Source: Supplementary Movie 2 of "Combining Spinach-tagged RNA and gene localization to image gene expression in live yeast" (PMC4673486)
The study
The authors insert a single Spinach RNA aptamer between the coding region and the 3'-UTR of chosen genes in budding yeast (Saccharomyces cerevisiae). The aptamer fluoresces green when it binds the dye DFHBI, present in the medium, so they can follow specific mRNAs in living cells.

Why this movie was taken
It follows STL1, an osmotic stress-responsive gene, in wild-type cells treated with 0.4 M NaCl. Green is the STL1-Spinach signal; red is Nup159-mCherry, a nuclear pore protein marking the nuclear periphery. Single panel, two colours merged. Spinning-disk confocal; each frame is a maximum projection of 11 planes 0.3 µm apart, denoised by software. Recording began 2 min after salt was added; the printed clock (taken as min:s) runs from 02:00 to 14:00. The caption gives one stack per 5 s, but the clock and 122 frames suggest about 6 s per frame. Scale bar 5 µm.

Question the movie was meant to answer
After salt is added, does the STL1-Spinach signal change over time, and where is it relative to the nuclear periphery?

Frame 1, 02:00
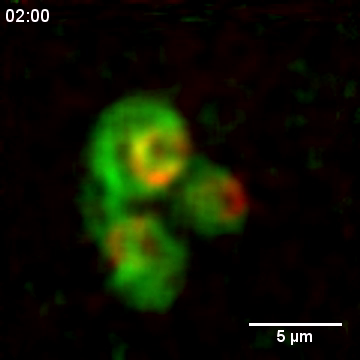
These budding yeast cells are two minutes into hyperosmotic stress, when salt draws water out and the cell must accumulate glycerol to recover. In other work, the MAP kinase Hog1 enters the nucleus within minutes and, with the transcription factor Hot1, switches on STL1, a normally almost silent gene for a plasma-membrane glycerol/proton symporter. Its transcripts must then leave through nuclear pores, where Nup159 sits on the cytoplasmic face and helps the helicase Dbp5 release exported mRNA. The movie asks when STL1-Spinach RNA appears and where it lies relative to that boundary.

The largest cell shows its nuclear envelope clearly, as a Nup159 ring about 3 µm across with one denser patch, perhaps clustered pores or envelope seen edge-on. Its two neighbours have fainter, less complete Nup159 outlines. The Spinach channel is diffuse, strongest in the cytoplasm of the largest cell and weaker inside its ring, and no nucleus holds a distinct spot that would suggest an active STL1 locus. Strong induction is unlikely this early, so much of this haze is probably autofluorescence and DFHBI background, although some early transcript cannot be excluded. Because the stack is projected, signal overlapping the ring may lie above or below the nucleus.

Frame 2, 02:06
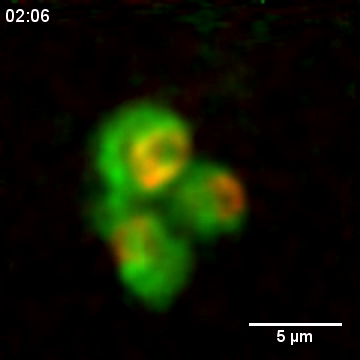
STL1 expression does not visibly advance in these six seconds: the Spinach signal stays diffuse in the cytoplasm of all three cells, and no nucleus gains a distinct spot. That is expected even if Hog1 has already reached the gene. Yeast RNA polymerase II typically adds roughly 20–30 nucleotides per second, so six seconds covers only 120–180, and the aptamer lies beyond a coding region of about 1.7 kb. A polymerase starting now would need about a minute to make Spinach, which must then fold and bind DFHBI, so the reporter trails promoter activation.

Nup159 now outlines a more complete, compact ring in the smaller neighbour beside the largest nucleus, so its earlier partial outline probably reflected weak signal rather than missing pores. In the largest cell, the dense Nup159 region looks broader and slightly shifted, perhaps because the nucleus turned or shifted slightly; pore rearrangement cannot be inferred from one noisy, denoised interval.

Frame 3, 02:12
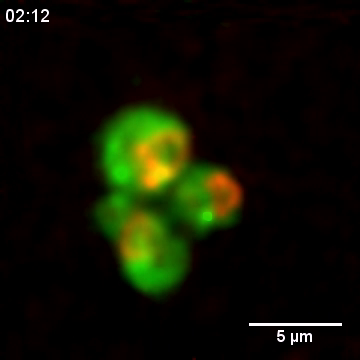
Compact Spinach signals now stand out from the haze, though not necessarily because STL1 RNA has just been made. Cell outlines and Nup159 rims sharpen in the same six seconds, so better focus or denoising may be revealing signal that was blurred before. The cell with the compact nucleus shows a sharp spot, under 1 µm wide, in the cytoplasm just outside its Nup159 ring. The largest cell has a broader focus well away from its nucleus, where the haze was already strong, and another, about 1 µm wide, on its dense Nup159 region.

That perinuclear focus is where STL1 RNA could be expected, since in other work the gene lies at the nuclear envelope before and after 0.4 M salt [PMC3682539]. It is early, though: a live STL1-promoter reporter usually needed more than four minutes of milder salt to fire [PMC7311541]. Projection could also superimpose cytoplasmic signal. One transcript carries only one dim aptamer, so each spot would probably need several RNAs together. Dye aggregates or denoised noise remain possible unless the spots persist.

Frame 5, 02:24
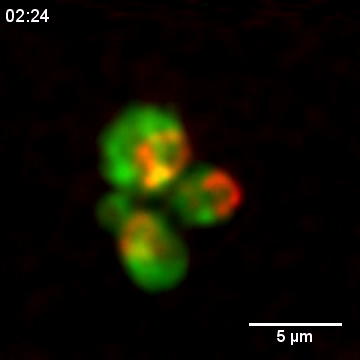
The largest cell's perinuclear Spinach focus holds its brightness over these twelve seconds while the surrounding cytoplasmic haze falls by about a sixth, so it now stands out more. Its steady level shows no burst of STL1 expression. It could be RNA at the envelope-associated gene or leaving through pores, but a fixed structure above or below the envelope would look the same.

The cytoplasmic foci fade more. The sharp one beside the compact nucleus softens into a dim patch without leaving its place, while the largest cell's outer focus brightens, then weakens where it is. Decay of the RNA is unlikely, since yeast mRNAs usually last minutes, and freely diffusing mRNPs would drift apart rather than dim in place. Crowded cytosol, tethered material or changing dye signal fits better. Spinach haze also weakens across all three cells, perhaps because light isomerises bound DFHBI, which in other work dims Spinach within seconds until fresh dye replaces it.

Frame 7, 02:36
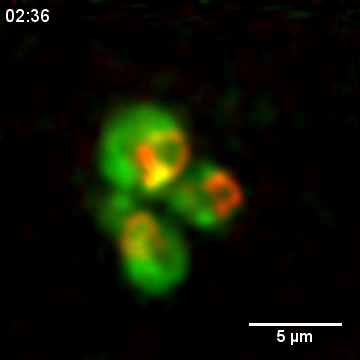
All three cells brighten in the Spinach channel over these twelve seconds, but this mostly restores what they lost by 02:24, so it is not convincing STL1 induction. A change shared by every cell, with some rise in the cell-free background, points to image scaling, denoising or dye rather than three genes firing together. The largest cell's perinuclear focus is a partial exception: it gains about a fifth and passes its 02:12 level, whereas the cytoplasm around it does not. That could be RNA gathering at an early-firing gene or near pores, but one interval is thin evidence.

The compact patch outside the smaller nucleus has brightened again in the same place. Free mRNPs should wander over these seconds, so a patch that stays put suggests tethered RNA, a dye aggregate, or simply cytosol crowded between nucleus and vacuole. The lower cell fits the last idea: its signal curves around a dimmer area beside the nucleus, probably an unlabelled vacuole. Neither of these two nuclei shows a matching focus.

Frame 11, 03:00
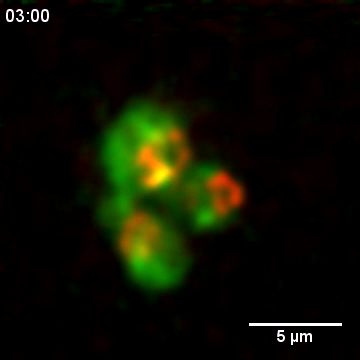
The cells still show no general STL1 burst at three minutes: cytoplasmic Spinach falls by about a sixth over these 24 seconds, so the brightening at 02:36 was not sustained. The largest cell's perinuclear focus is spared, dimming only slightly, and is now about twice as bright as the cytoplasm around it. RNA held at the gene or pores could keep it bright, but so could a structure that bleaches slowly.

Elsewhere the lag could lie upstream of the RNA. In other work, abrupt salt entry transiently loosens proteins from chromatin, and Hog1 activity at membrane ion transporters helps restore binding before stress genes switch on. Dye photobleaching or isomerisation could also hide a few early transcripts.

The broad outer focus in the largest cell gradually melts into the haze, whereas the patch beside the compact nucleus stays in place, as crowded cytosol or tethered material would. The thinner Nup159 rim of the largest nucleus becomes patchier, more likely through nuclear tilt or noise than pore loss.

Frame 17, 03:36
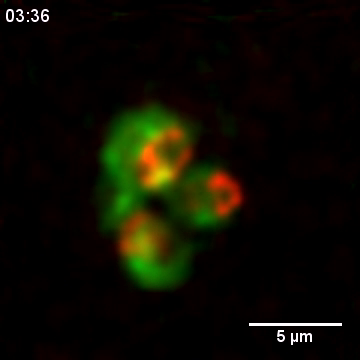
The cells still show no rise in STL1-Spinach; over these 36 seconds the cytoplasmic signal thins by nearly a fifth. The largest cell's perinuclear focus dims by about the same proportion without moving, while Nup159 there stays strong. Fading in step with the haze gives no sign of RNA being added and fits a shared loss of fluorescence, probably through bleaching of cellular flavins or light-driven loss of DFHBI fluorescence. Slow STL1 synthesis hidden beneath this decline cannot be excluded.

As the haze thins, a compact patch stands out more clearly between the largest and lower cells, probably in a small cell or bud there. It has stayed at nearly the same place since about 02:12, so it may be dense cytosol left visible rather than newly made RNA. In the lower cell, the remaining signal forms a clearer crescent around the presumed vacuole. The largest nucleus's thin Nup159 rim becomes more continuous again, so its earlier patchiness did not reflect lasting loss of pores or bleaching.

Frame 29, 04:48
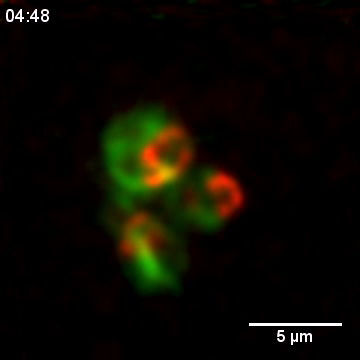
The cells still show no general STL1 burst nearly five minutes into stress, and the Spinach haze keeps thinning. The largest cell's perinuclear focus drops sharply near 04:06, then regains part of its brightness by 04:48 in the same place and at about the same width. Nup159 dims only slightly. In other work, STL1 genes usually begin firing a little after four minutes in milder salt [PMC7311541], so this partial recovery could include early RNA, but a return this small lies within the flicker.

The lower cell's crescent gradually loses one arm while signal beside the nucleus holds up, ending as a streak from the nuclear region into the cytoplasm. Local RNA is possible, but this looks more like redistribution than net gain. Cytosol squeezed beside or between vacuole lobes would fit, since hyperosmotic shock shrinks and fragments yeast vacuoles within minutes in other work. The largest cell now also shows signal around a darker area, probably its vacuole.

The compact patch between the largest and lower cells fades too, so it was not the lasting dense cytosol I suggested.

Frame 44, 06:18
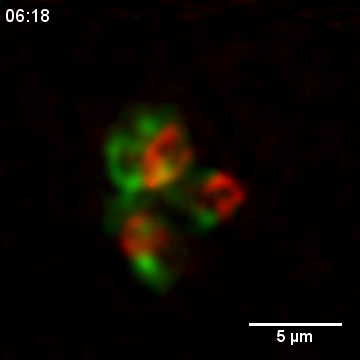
All three cells still lack a clear STL1 burst at 06:18, but their Spinach signal is sorting into local patches. The largest cell's perinuclear focus fades to its weakest level near 06:06 and is barely recovering, so any RNA there is not yet building up. Meanwhile the same cell's cytoplasm forms a partial rim around the presumed vacuole, and by about 05:42 a bead where that rim meets the nucleus outshines the focus. Cytosol or an organelle crowded between nucleus and vacuole would explain such a bead, and it warns that compact signal alone does not identify a transcription site.

In the lower cell, the streak shortens by about 05:12 into a bright patch just outside the Nup159 boundary, with weaker overlap on the nucleus that fades later. RNA leaving the nucleus could look like this, but pore transit is far faster, and free mRNPs should then disperse. Nup159 there also changes from a broken outline to a fuller disc, so the nucleus may have turned, shifting which cytosol overlaps it. The smaller neighbour keeps a patch beside its envelope.

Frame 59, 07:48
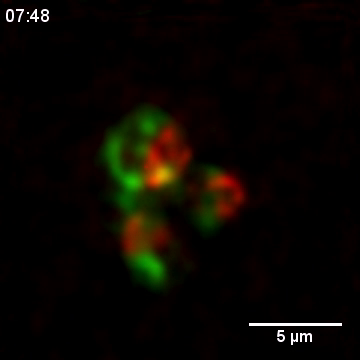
The largest cell's perinuclear Spinach focus recovers, which is the first rise here that the haze does not share. It brightens by nearly a third between 06:18 and 06:36, dips near 07:36, then partly returns by 07:48, always at the same place, while cytoplasmic haze thins slightly. The position is old, since signal has sat there since about 02:12; what is new is the gain against a falling background.

The timing suits STL1, whose gene usually starts firing a few minutes after salt and lies at the envelope in other work [PMC7311541, PMC3682539]. Several polymerases past the aptamer, or finished RNAs awaiting export, would hold several Spinach copies together. Yet the cytoplasmic bead beside the same nucleus stays equally bright, so cytosol or an organelle projected over the envelope remains possible.

The lower cell keeps its patch outside the envelope. In the smaller neighbour, the patch at one end of the Nup159 arc fades while one at the other end brightens to about 07:18 and dims again, so neither cell shows growing RNA output.

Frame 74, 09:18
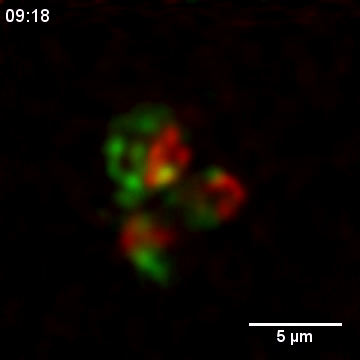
The largest cell keeps its perinuclear Spinach focus for another 90 seconds at the same place on the Nup159 envelope. It swings by about a fifth, with dips near 08:06 and 08:48, and ends as bright as it began. Spinach looks more prominent there mainly because local Nup159-mCherry fades by about a quarter, probably through bleaching.

If this is STL1 RNA, repeated supply is needed: the aptamer lies near the transcript's 3′ end, so each polymerase probably carries it only briefly before cleavage. A lasting focus would need repeated initiation, or finished RNAs lingering near the gene or pores. A stationary organelle would need neither.

The smaller neighbour still shows the compact Spinach patch at one end of its Nup159 arc, flickering but not growing, so it is not a new response. The lower cell has only faint overlap with its envelope, and its cytoplasmic patch dims.

Cytoplasmic signal does not build up in any cell. The largest cell's rim around the presumed vacuole only becomes more beaded, so export is either small or too dispersed for single aptamers to reveal.

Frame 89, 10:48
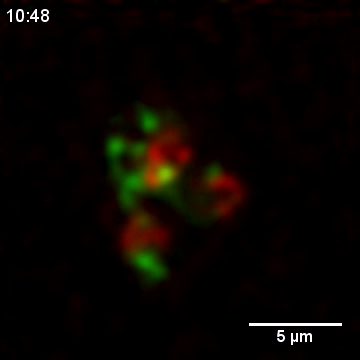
The largest cell's perinuclear Spinach focus dulls near 09:36, then brightens by about a third from that low by 10:48, ending somewhat above its 09:18 level without moving. Nup159-mCherry keeps fading there, but this gain is in Spinach itself. Repeated transcription or slow release of finished RNA would explain it, with fresh DFHBI replacing dye lost to light. At 0.4 M salt, Hog1 typically remains nuclear at this stage in other work, so continued firing is plausible.

The same cell's cytoplasm argues for caution. A patch beyond the nucleus's far end, faintly present since early in the movie, brightens by about half around 09:36 and stays in place. RNA tethered to the ER while the transporter is translated could do this, but so could cytosol or autofluorescent mitochondria between vacuole lobes. If a cytoplasmic structure can brighten this way, the focus could too.

The smaller neighbour's patch persists but now lies mostly just outside Nup159, which suits cytosol better than a gene. The lower cell's overlap sharpens briefly near 10:36, then softens, giving no sustained focus.

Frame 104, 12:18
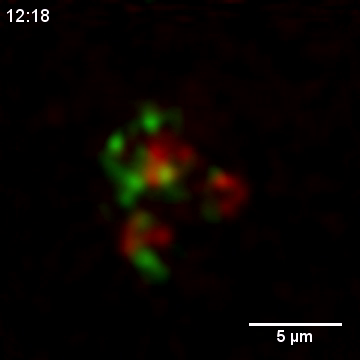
The largest cell keeps its perinuclear Spinach focus, now for about ten minutes. It dims near 11:12, recovers by 11:48 and is duller again by 12:18, within its usual flicker. Yeast genes normally jiggle by a few tenths of a micrometre over seconds, so a focus that holds its place to within about 0.1 µm fits a gene or RNA held at the envelope. The bead beside the nucleus is just as still, however, so steadiness does not separate a gene from a fixed cytoplasmic structure overlying the nucleus.

The lower cell's faint Spinach overlap becomes a recurring, weaker patch at its nuclear edge from about 11:18. It could be a late response, but Nup159 there also opens from a disc into a broken outline, so the nucleus may have turned.

The smaller neighbour again has Spinach patches at both ends of its Nup159 arc by 11:36, which suits cytosol flanking the nucleus better than one active gene. Cytoplasmic Spinach still does not accumulate in any cell, giving no visible sign of large-scale export.

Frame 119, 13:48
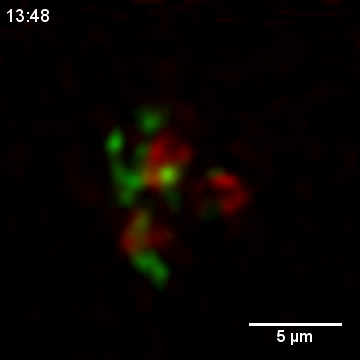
The largest cell's perinuclear Spinach focus strengthens late in the response. It brightens by 13:00, dips near 13:18, then gains nearly a third by 13:36, its sharpest contrast so far, and eases slightly by 13:48 without leaving the envelope. Nup159 keeps fading and the cell's far cytoplasmic patch halves by 13:36, so mCherry bleaching or a general brightening would not explain the gain. Not every cytoplasmic structure dims, however: the outer bead on the vacuole rim brightens until about 13:24 before easing, so local flicker remains an alternative.

Probably the gene is firing again, or finished RNAs are collecting there faster than they leave, though projection still allows a cytoplasmic structure over the nucleus. In other work, the STL1 promoter falls silent as Hog1 leaves the nucleus, with adaptation taking about 14 minutes even in milder salt [PMC7311541], so transcription now is plausible.

The lower cell's overlap stretches into a streak along its envelope, which fits neighbouring cytosol better than a single locus. The smaller neighbour's patches only flicker. Cytoplasmic Spinach still does not build up in any cell, so export remains unseen.

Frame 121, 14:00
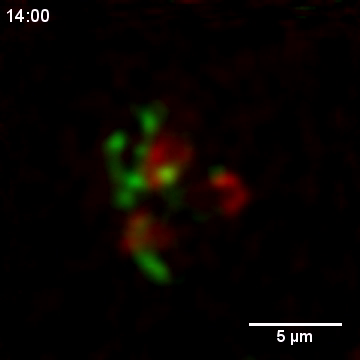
The largest cell ends the movie still holding its Spinach focus at the Nup159 envelope, nearly twelve minutes after the signal became distinct there. Over these twelve seconds the focus dims by about a tenth without moving, while the same cell's far cytoplasmic patch and the bead beside the nucleus brighten. These opposite swings could reflect dye exchange or denoising, and they do not show RNA moving from one place to another. They also limit what the gain at 13:36 proves.

The lower cell's perinuclear streak fades and the smaller neighbour's patch stays at its nuclear edge, so neither adds a convincing locus. The best reading is one candidate site in three cells, where STL1 RNA may be made or retained near pores. That fits other work, in which fewer than two-thirds of cells fired an STL1-promoter reporter in milder salt [PMC7311541]. Because the focus was already there shortly after 02:00, before the gene usually fires, part of it may be an older structure. Neither cytoplasmic accumulation nor shutdown is visible by 14:00. A control without the aptamer would be needed to exclude autofluorescence.

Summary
Salt draws water from yeast, and in other work Hog1 and Hot1 answer by switching on STL1, whose transporter imports glycerol. The STL1 gene lies at the nuclear envelope before and during 0.4 M salt [PMC3682539], so its RNA could first appear beside pores marked by Nup159.

At 02:00 the three cells hold diffuse Spinach signal, probably largely autofluorescence and dye background. It halves by about 05:00 and keeps falling. Cytoplasmic signal sorts into patches around presumed vacuoles and never visibly accumulates overall.

The largest cell carries a focus about 1 µm across at its Nup159 envelope from about 02:12 to 14:00. It is brightest near 02:36, fades to a minimum near 06:06, then rises in steps to a late high at 13:36 while the haze falls. Repeated STL1 transcription, or RNA retained near pores, could sustain the later rise. The early signal precedes the gene's usual start, so an older structure may contribute. The other two cells show no convincing locus.

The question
The movie answers this partly. Spinach signal does change: overall it falls about fivefold, from diffuse haze (02:00, 02:36) through a dimmer, uneven stage (04:48) to discrete patches (10:48, 14:00). Against that fall, the perinuclear focus gains about half again between 06:06 and 13:36, the best sign of STL1 RNA here. It is not unique, since some cytoplasmic beads brighten too. Position is clearer: the focus coincides with the Nup159 envelope throughout, while most other signal is cytoplasmic. The smaller neighbour has patches at either end of its Nup159 arc, and the lower cell's main patch lies just outside its envelope. Projection cannot place the focus inside, on or over the nucleus, and pre-salt frames and an aptamer-free strain are missing. The study's single-plane wild-type movie supports the reading: another cell gains a focus at its Nup159 rim while its haze fades.

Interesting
Late cytoplasmic Spinach signal resembles organelles. By 14:00 the largest cell has connected beads and the lower cell a rod about 2 µm long, all nearly stationary. Long Spinach rods away from the nucleus also persist in the study's nup60 mutant movie. Flavin-rich mitochondria could look like this, as could RNA on ER or squeezed cytosol. Confidence is moderate that this is not freely diffusing mRNA. Image an aptamer-free strain with and without DFHBI, adding mitochondrial and ER markers.

The perinuclear focus stays beside the largest nucleus's dense Nup159 region for nearly twelve minutes. STL1 might be tethered to pores, as other work suggests [PMC3682539], or export might be slow there. A cytoplasmic bead close by is equally still, so confidence is low. Label the STL1 locus and an envelope marker in 3D, use single-molecule FISH, and repeat in pore-tethering or export mutants.

Nup159 is uneven: the smaller neighbour's ring opens toward the cell interior from early in the movie to its end. This could be a pore-poor nucleus–vacuole junction. Such persistence makes noise unlikely, but a fixed tilt would look similar, so confidence is low. Co-image Nvj1, a vacuole marker and a second nucleoporin, before and after salt.

